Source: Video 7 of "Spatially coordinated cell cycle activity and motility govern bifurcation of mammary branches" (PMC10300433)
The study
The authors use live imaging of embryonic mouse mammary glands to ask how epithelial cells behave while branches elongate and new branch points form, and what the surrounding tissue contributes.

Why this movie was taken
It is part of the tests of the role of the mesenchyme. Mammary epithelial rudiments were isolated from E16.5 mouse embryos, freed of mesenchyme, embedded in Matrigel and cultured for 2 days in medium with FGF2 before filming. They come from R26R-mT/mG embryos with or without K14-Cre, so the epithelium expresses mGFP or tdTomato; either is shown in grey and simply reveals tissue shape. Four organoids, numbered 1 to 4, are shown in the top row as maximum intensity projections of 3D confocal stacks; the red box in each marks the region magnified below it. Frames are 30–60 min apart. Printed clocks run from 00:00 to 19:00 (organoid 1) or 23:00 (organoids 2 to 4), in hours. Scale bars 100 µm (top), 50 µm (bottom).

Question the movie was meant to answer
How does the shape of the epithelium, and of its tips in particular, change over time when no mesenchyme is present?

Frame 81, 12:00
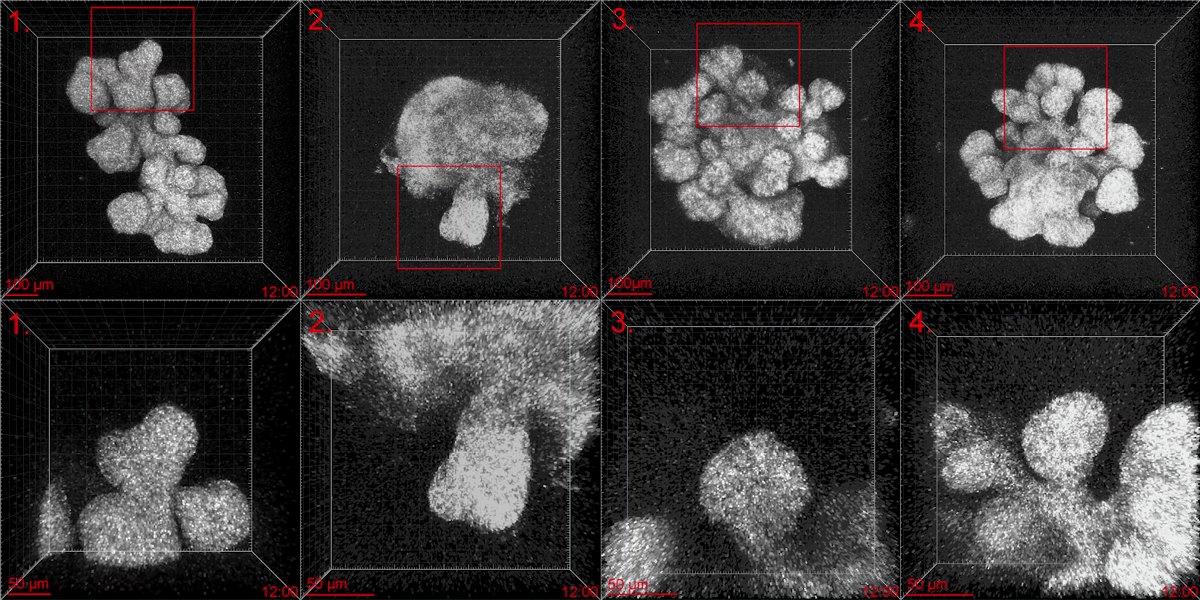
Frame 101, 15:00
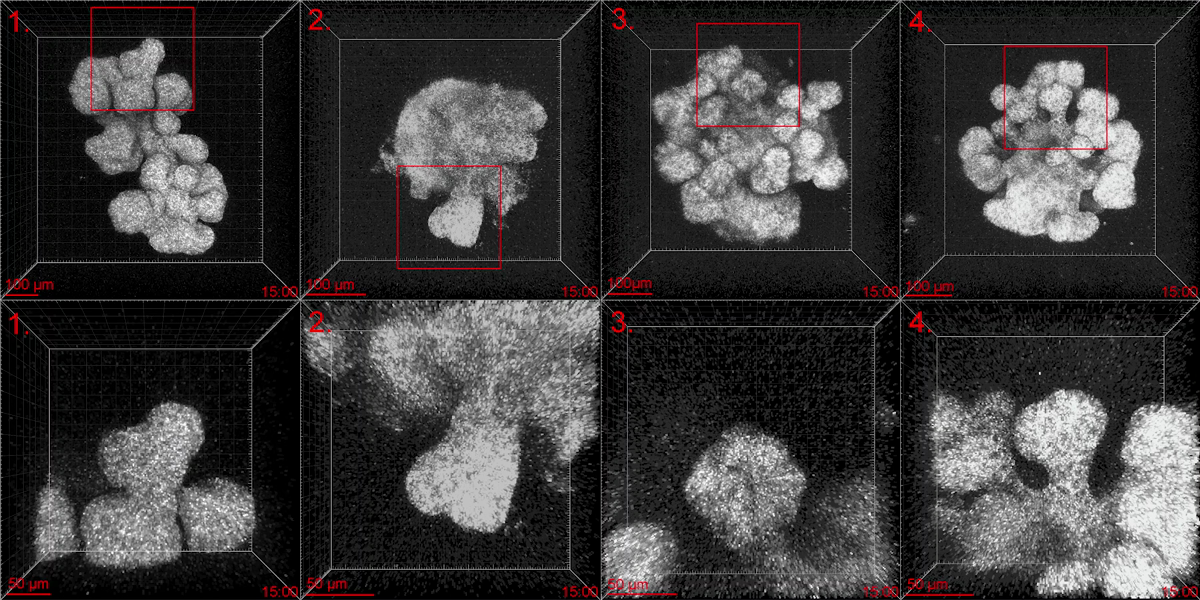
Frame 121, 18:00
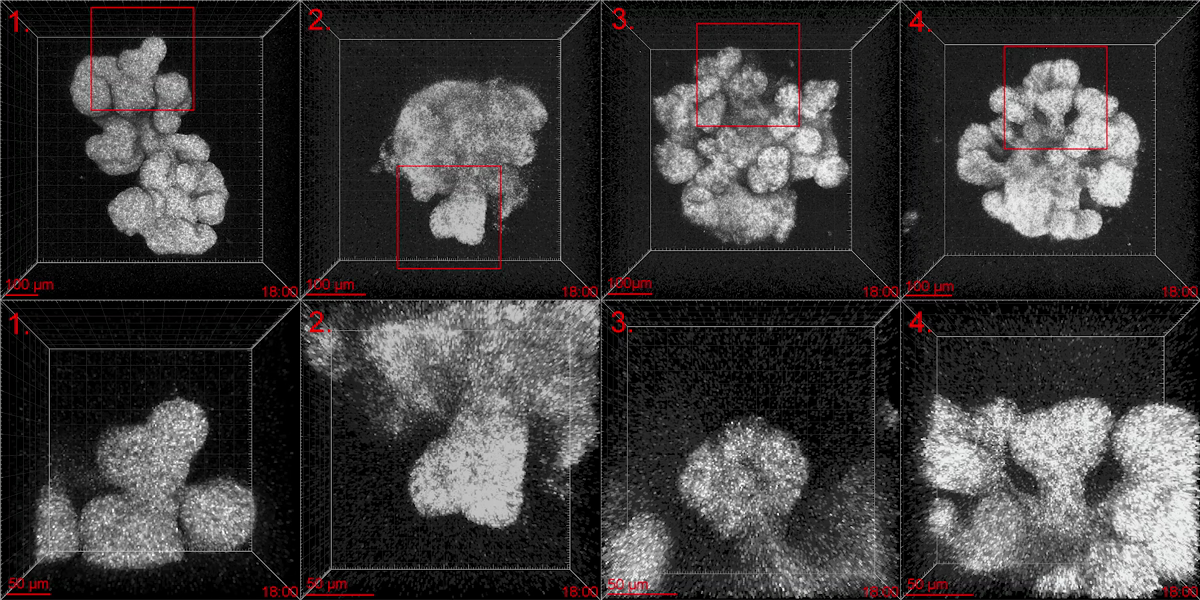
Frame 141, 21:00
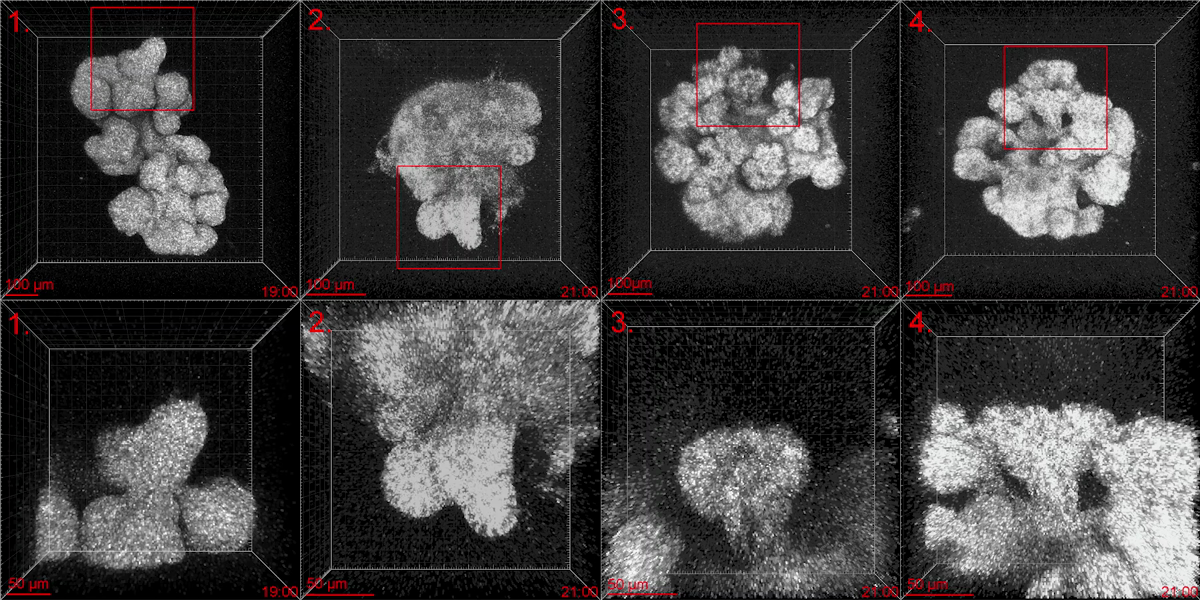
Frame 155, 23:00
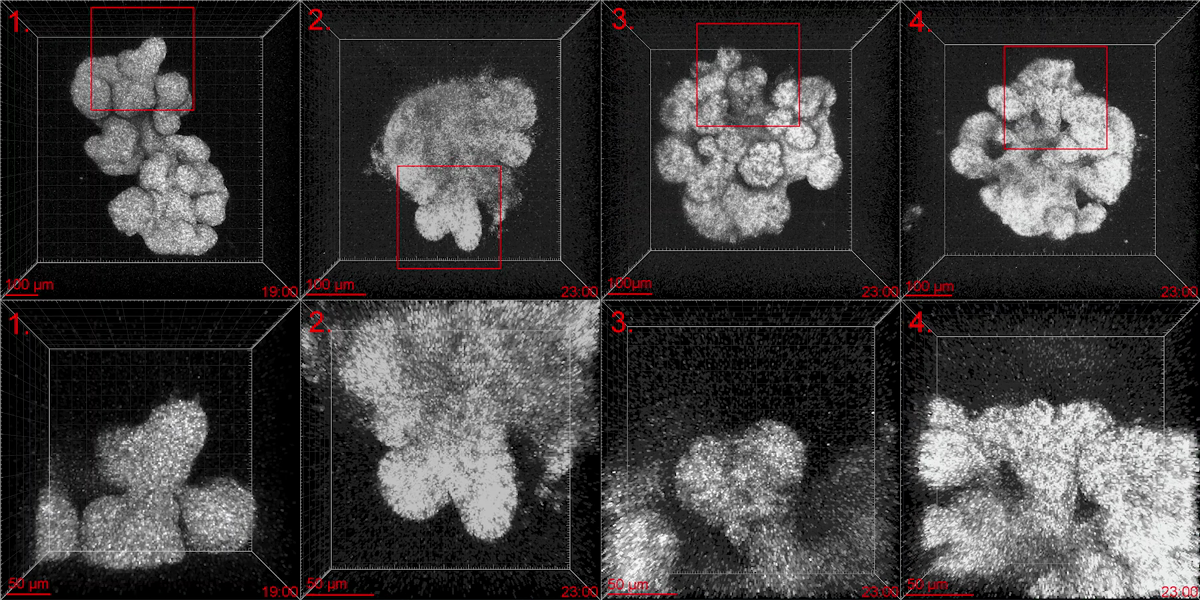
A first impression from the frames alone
A tip cleft forms, partly fills, and reopens at nearly the same place before it holds. The tip flattens, is notched by about 13:30, is almost refilled around 16:00, and is notched again at much the same position by 17:30-18:00. It then deepens from about 19:00 and holds to 23:00. A cleft reopening at the same site suggests the epithelium keeps a local mark (stiff basement membrane patch, contractile cells, slower cells) after the shape has relaxed. Splitting would then be a series of attempts that ends when the cleft floor is anchored. No mesenchyme is there to place the mark. The shape sequence is seen; the mark is inferred from one tip.

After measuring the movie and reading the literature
A splitting tip's notch shallows, then deepens
In one of four mesenchyme-free mammary organoids, the outline notch of a splitting tip became shallower for about two hours and then deepened for good near the same place, but it never clearly vanished, and the bottom of the notch barely moved while the two lobes drew back or turned.

One limit first: the test that would decide this, following the groove in 3D, cannot be run on a projection from a single angle. The claim kept is one event, in 1 of 4 organoids.

When a mammary tip splits, its end flattens and a cleft separates two daughter tips. The first reader saw a cleft in organoid 2 form, almost fill, and reopen at one site, and proposed that the epithelium keeps a local mark there.

The fluctuation is in the pixels. Using distinct images only, notch depth rose from under 2 um at 11:00 to 9.6 um at 13:30, fell to 3.1 um at 15:30, was 7.2 um at 17:00, and reached 22 um at 23:00. Seven segmentation settings agree; late jitter is 0.75 um. Aligning on the parent body alone keeps the dip, so drift does not cause it.

But some indentation remained throughout, and the floor hardly moved: between 13:30 and 15:30 it shifted 1.5 px, while the left and right lobe bottoms withdrew 7 and 5.5 px. The notch moved about 7 um sideways and returned. A groove between two persisting lobes needs no memory to deepen again there.

What made the lobes withdraw is untested. Turning is suggested by narrowing at 14:30 and by organoid 3, where a notch leaves the outline while a seam stays visible. Against turning, the tip was wide again at minimum depth, and I found no seam in organoid 2 at 15:30. Real partial relaxation therefore stays possible.

Other outlines waver too: slightly in organoid 1, and more in organoids 3 and 4 but at changing positions. This weakens any special meaning of the dip. By eye, neither of two bifurcations with mesenchyme shows it; that is too few to say mesenchyme prevents it.

The source paper counts mesenchyme-free splitting events from this experiment (Fig. 8) and, in Fig. S3, reports unstable bifurcations reabsorbed by the parent tip: 0 of 27 in controls, 3 of 16 before and 4 of 5 after a cell-cycle block. Failed clefts are modelled in salivary gland; flattening before clefting and slow cells at the cleft are known in mammary organoids.

What is left as new is a single time course of one wavering cleft, a new case of a known kind. No marker was imaged, so the local mark is unsupported.

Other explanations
1. Real partial relaxation of an unstable bifurcation, then resumed growth with no special mark (about 30%). For: the width evidence above; the paper reports unstable bifurcations with daughter tips reabsorbed. Against: floor nearly static, groove never clearly lost.
2. Complete closure and reopening at a marked site - basement-membrane patch, contractile or slow cells (about 5%). For: x at 17:00 (153.6 corrected) matches 13:30 (154). Against: indentation remains, x moves about 7 um in between, and the boundary between two persisting lobes is the default place for a notch. No marker channel, so untested.
3. Pure turning of the tip at constant groove depth (about 4%). For: narrowing at 14:30. Against: width is recovered at the minimum depth; not measurable without the 3D stack.
4. Drift, repeated frames or segmentation noise (about 1%): seven settings agree, only distinct images used, and the body-aligned test keeps the dip.

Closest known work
Nearest: PMC10300433 (source, opened): bifurcations can be unstable and reabsorbed; differs - whole explants at 3 h steps, mostly after mitomycin, no recovery described in the passages read.
PMC10112963 (opened, searched passages): mammary organoid tips elongate, flatten, then cleft in about 75% of bifurcations, with slower cells at the nascent cleft; differs - no shallowing and re-deepening in the passages read.
PMC3836695 (opened, searched passages): salivary clefts go through initiation, stabilisation, progression; unstabilised 'failed' clefts regress in its model; differs - other organ, simulated classes.
PMC8988230 (opened, searched passages): branched mammary organoids, nothing on cleft reversal found.
PMC4299504 (opened, searched passages): kidney node retraction, a different later process.
Left as new: only the 30-min time course of one mesenchyme-free mammary cleft that became shallow and later deepened.

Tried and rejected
A first whole-hull depth measure jumped to the right wall; replaced by one limited to the lower contour. V2 contouring gave unusable depths and the V6 run crashed; both judged by eye. Smoothed interior intensity gave no clear seam at 15:30.

My earlier statement that organoids 1 and 4 show no dip was too strong. Measured (organoid 2's pixel scale is applied to all, so organoid 1's micrometres are not calibrated): organoid 1 goes from about 7.8 px at 11:00 to 5.3 px at 13:00 and 8.6 px at 14:00. Organoid 4 goes 9.0 (16:30), 6.0 (19:00), 7.4 (20:00), 3.8 (22:00), 6.4 (23:00), with notch x moving from 120 to about 155 as more lobes and neighbours crowd in. Organoid 3 goes from about 12 to 2-3, then 9.6 (18:30), 3.4 (20:00), 7.7 (23:00), at changing x and with scatter of several um between time points.

